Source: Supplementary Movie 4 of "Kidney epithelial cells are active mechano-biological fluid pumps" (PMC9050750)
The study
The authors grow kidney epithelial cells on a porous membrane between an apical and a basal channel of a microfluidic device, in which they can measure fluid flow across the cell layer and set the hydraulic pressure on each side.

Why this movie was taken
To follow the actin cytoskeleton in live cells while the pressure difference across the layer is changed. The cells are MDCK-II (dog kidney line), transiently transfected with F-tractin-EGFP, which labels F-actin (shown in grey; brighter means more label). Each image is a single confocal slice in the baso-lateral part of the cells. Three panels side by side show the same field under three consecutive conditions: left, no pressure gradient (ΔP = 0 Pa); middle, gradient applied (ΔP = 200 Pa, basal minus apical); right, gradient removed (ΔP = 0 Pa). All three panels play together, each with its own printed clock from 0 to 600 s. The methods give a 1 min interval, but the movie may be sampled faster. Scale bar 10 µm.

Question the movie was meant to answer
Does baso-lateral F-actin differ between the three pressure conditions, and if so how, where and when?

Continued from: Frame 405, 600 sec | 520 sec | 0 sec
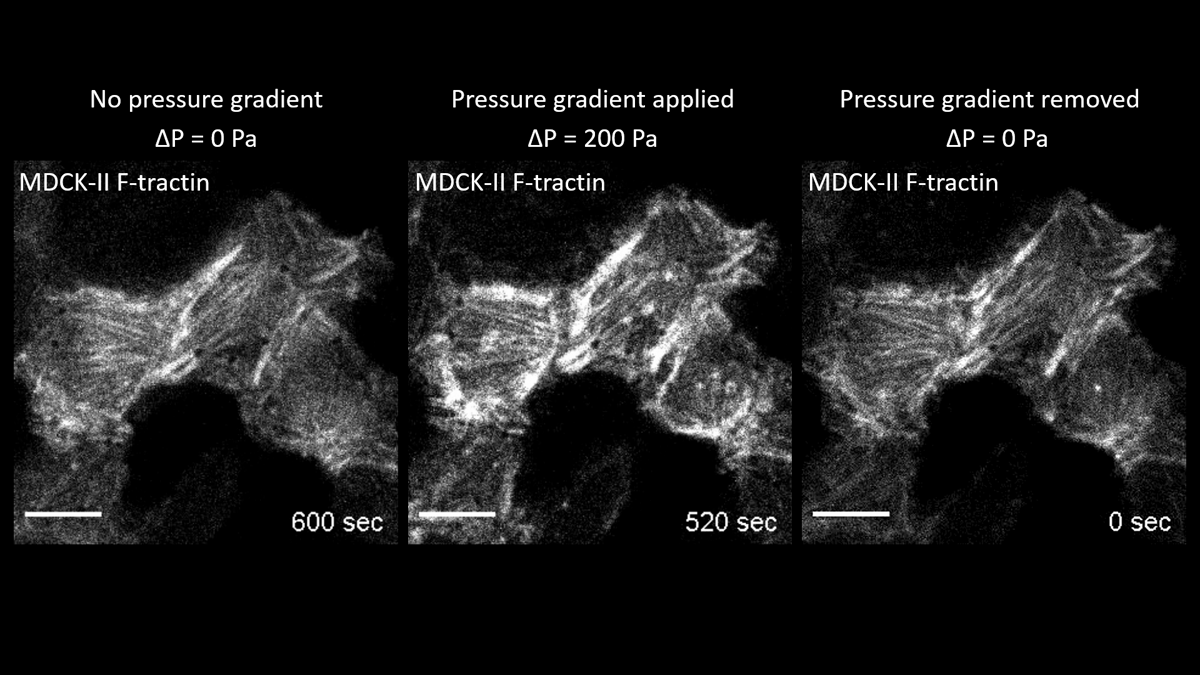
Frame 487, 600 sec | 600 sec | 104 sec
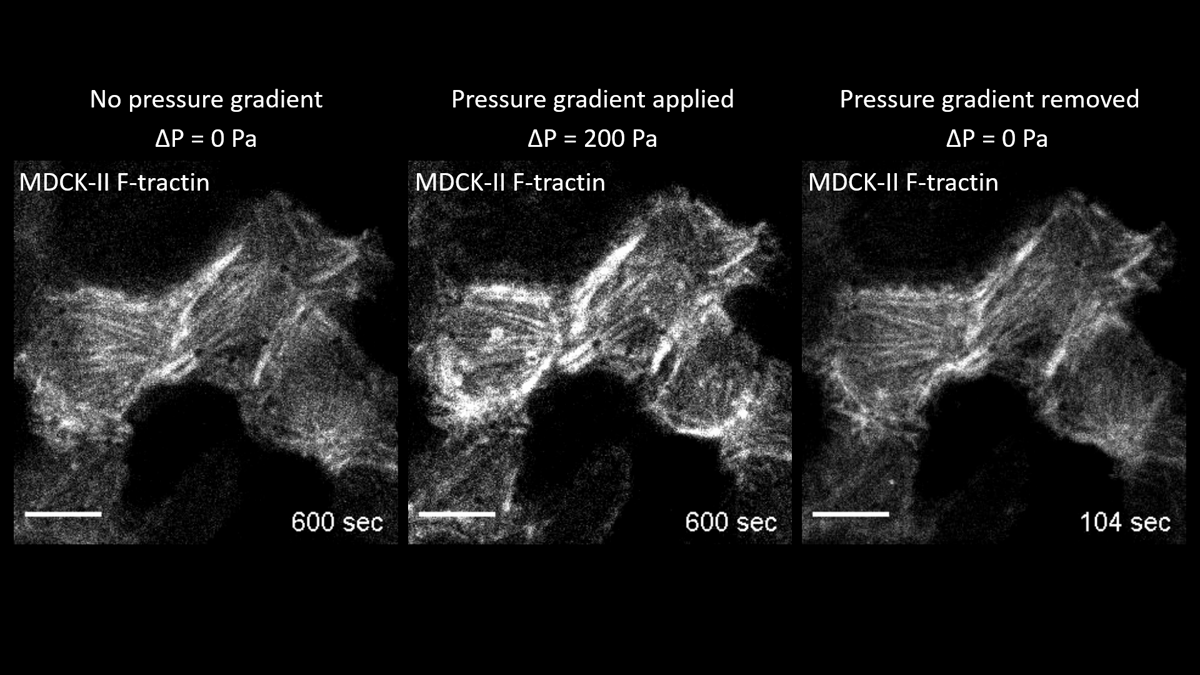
Removing the pressure gradient returns the cells to a nearly closed, fibre-rich arrangement. They end the 200 Pa period with the clefts still open and strong peripheral bands. The fan cell holds a bright spot and a new ring among straight fibres, while the right-hand neighbour's puncta have mostly given way to short fibres, so partial fibre recovery never restored the contacts under load.

After removal, most of the reversal falls in the unrecorded delay: by clock zero the clefts are largely closed and the extra F-actin signal is gone. A small dark pocket left between the fan and elongated cells fills by about 80 s. Without basal pressure, the lateral spaces probably drain and neighbouring membranes come back together. Two puncta remain. The one in the right-hand neighbour dims within 24 s but keeps flickering at the same site, within about half a micrometre of where this cell made its spots under pressure and in the control; a fainter one persists near the fan cell's lower rim. No new crop of rings appears by 104 s, so pressure favours rings without being needed for every punctum.

Fibres keep their pre-pressure directions, suggesting that many anchorages survived. The elongated cell's outer band weakens, probably through relaxation, while total signal stays steady.

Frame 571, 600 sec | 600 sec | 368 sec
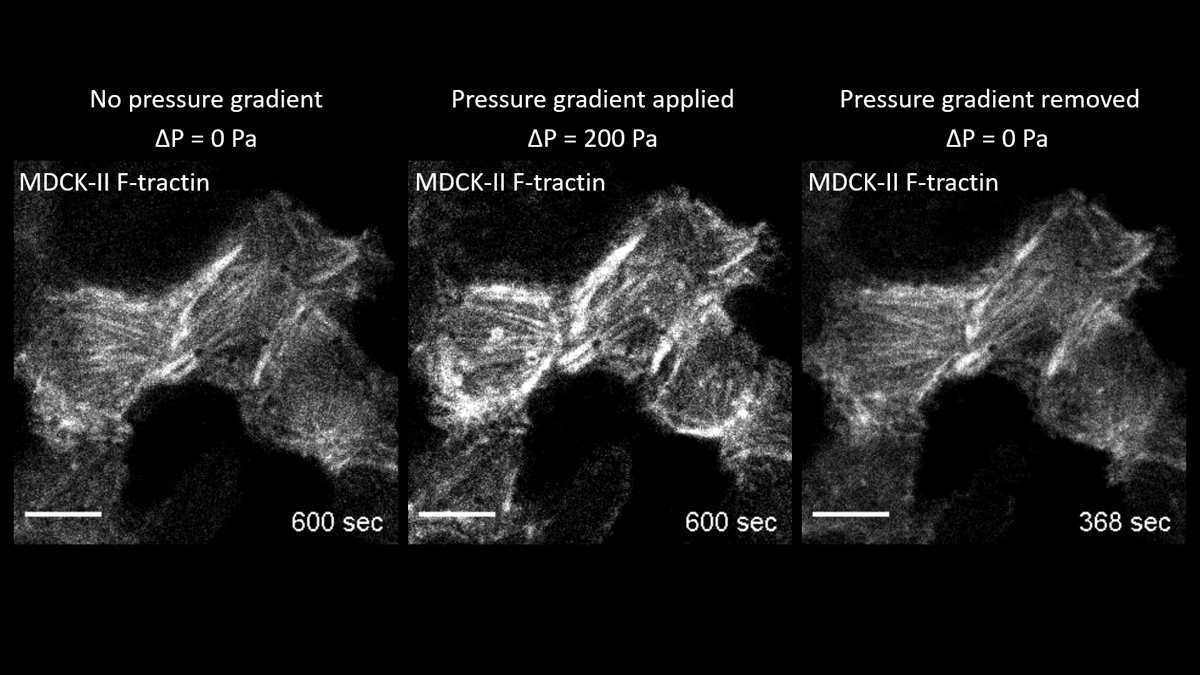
With the gradient gone, the cells hold the closed, fibre-rich state and only trim it locally. Through 368 s the fan cell's fibres and those radiating from the elongated cell's paired bundle stay distinct in their old directions, and the overall F-actin signal stays level. No long cleft reopens; only a small pocket shows at the top of the fan–elongated contact around 190–290 s. Adhesion and tension have probably settled into a steady state like that of the no-gradient control.

Remodelling is mostly at the margins. Below the bar at the elongated cell's right-hand contact, a separate actin spot flares at 184–192 s and fades by about 208 s, much like the brief burst near this contact in the control. The fan cell's curved far rim breaks into diffuse clumps, perhaps turnover of cortex no longer loaded by basal pressure.

The elongated cell forms a small ring around 168–200 s, and a compact spot occupies that place at 232–240 s before fading. The right-hand neighbour's persistent site brightens again near 192 s. Ring-to-spot structures therefore do not strictly require pressure, as the control also showed; their abundance under 200 Pa is what differs.

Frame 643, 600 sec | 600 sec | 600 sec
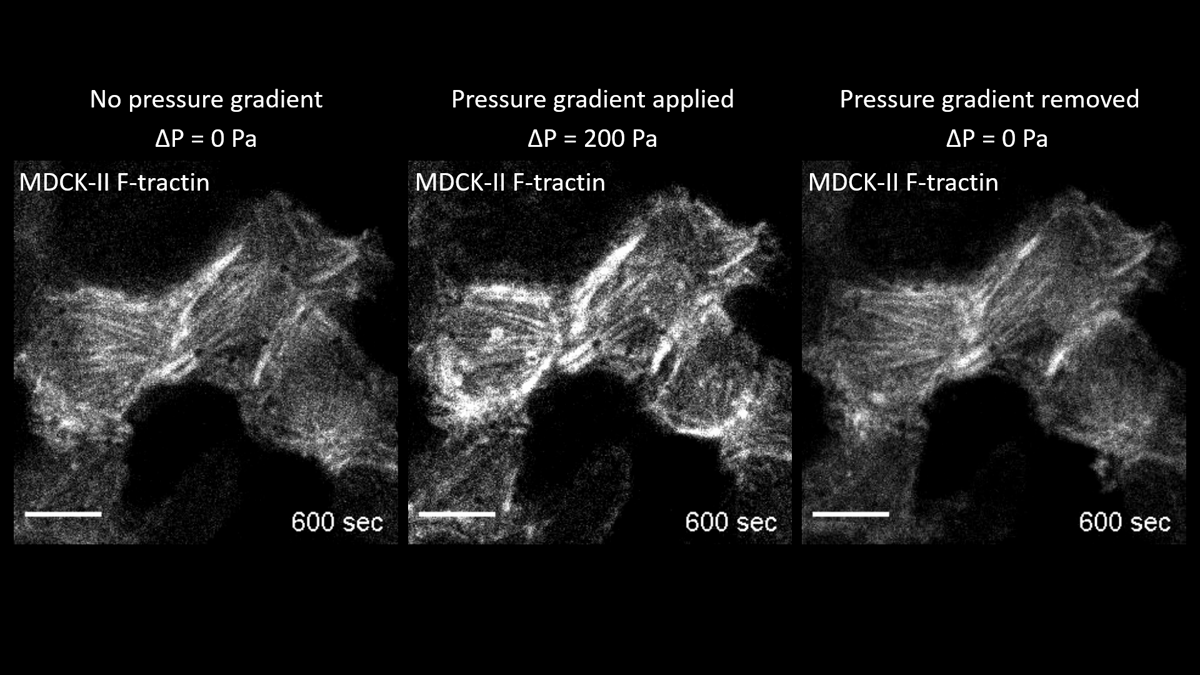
The cells finish the recovery period in the closed, fibre-rich state: through 600 s the fan and the elongated cell's fibres keep their old directions, no cleft reopens and no crop of rings returns. Balanced assembly and loss on surviving anchorages probably maintains this, as in the no-gradient control. One exception to the quiet is the right-hand neighbour's recurrent internal punctum, which brightens again around 430–465 s at the same site, so something stable, such as a membrane or adhesion structure, probably keeps recruiting actin there.

Slow remodelling continues at contacts. The compact bar at the elongated cell's right-hand contact persists while the dim strip beside it gradually fills, so the two cell edges may still be coming closer. The bright beads where the fan and elongated cells meet spread into a diffuse patch, and the right-hand neighbour shows a small ragged protrusion at its free lower edge.

Across conditions, then, pressure reversibly raises F-actin signal in this slice, strengthens bands beside open clefts and multiplies internal rings and spots without permanently erasing stress fibres. Changes in cell height may contribute, and the unrecorded switching delays hide how quickly most of the change and reversal occurred.

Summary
MDCK cells pump solutes across a sealed sheet, and water follows. Actin cortices support their lateral walls, and stress fibres, probably under myosin tension, anchor their bases. Without a gradient, the labelled cells kept fanned and parallel fibres and close contacts for 600 s. Their margins remodelled slowly, with two brief actin bursts: a curl at a contact tip at 176–192 s and an internal crescent at 440–480 s.

Under 200 Pa, clefts at both main contacts and sharper peripheral bands were already present at clock zero. F-actin signal in the slice then rose, about 10% by 56 s and over 20% by the end, in interiors as well as rims. Fibres became patchy, and rings and puncta spread through the fan and elongated cells from about 80 s. The fan's fibres were clear again by 312 s, but internal structures recurred asynchronously in all three main cells. Bands beside the second cleft strengthened from about 400 s. Basal pressure is probably distending lateral spaces and loading cortex and membrane.

After removal, signal had fallen back and contacts were nearly closed at clock zero; the last pocket at the fan's border filled by about 80 s. Fibres kept their old directions, and only isolated puncta and a rare ring appeared.

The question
Mostly yes, for this field. Under 200 Pa, baso-lateral F-actin signal is higher, contacts split into separate cortices with strong bands, and interiors carry many more rings and puncta, while stress fibres are disturbed but survive. Compare the control at 600 s with 200 Pa at 56, 160, 456 and 600 s, then with recovery at 0 and 600 s. Bands strengthen by 24–56 s, and fan-cell rings peak between about 100 and 208 s. Actin does not simply move to the margins, because interiors brighten at least as much.

The movie does not settle total cellular F-actin. Fixed marks, probably pores in the support, stay distinct under pressure, which argues against gross lifting or defocus, but one slice cannot exclude a change in cell height. Unrecorded switching delays hide onset and reversal times, and this is one field of a few transfected cells.

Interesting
First, actin rings in the fan cell become compact spots and then vanish, and new ones follow under load. They could be inward blebs retracted by actomyosin, as in endothelium [PMC7603353], or actin-coated vesicles or vacuoles. I am fairly sure of that sequence but unsure of its identity. It is not unique to pressure: a ring and spot also succeed each other in the elongated cell during recovery. Image a membrane marker, myosin II and a basal fluid dye in fast z-stacks, with and without blebbistatin.

Second, stress fibres reappear along their old directions, in the fan cell while pressure continues. Surviving adhesions may act as a template, or the rings may only have masked fibres. I am moderately confident that the directions persist. Co-image paxillin and F-actin in z-stacks.

Third, the right-hand neighbour makes actin spots at one internal site, within about half a micrometre, in all three conditions; under pressure the site grows a body about 3 µm long at 336–344 s. Pressure may amplify activity at a pre-existing membrane or adhesion structure. I am fairly confident of the position, not of what lies there. Image caveolin, clathrin and paxillin with F-actin at this site during pressure steps.

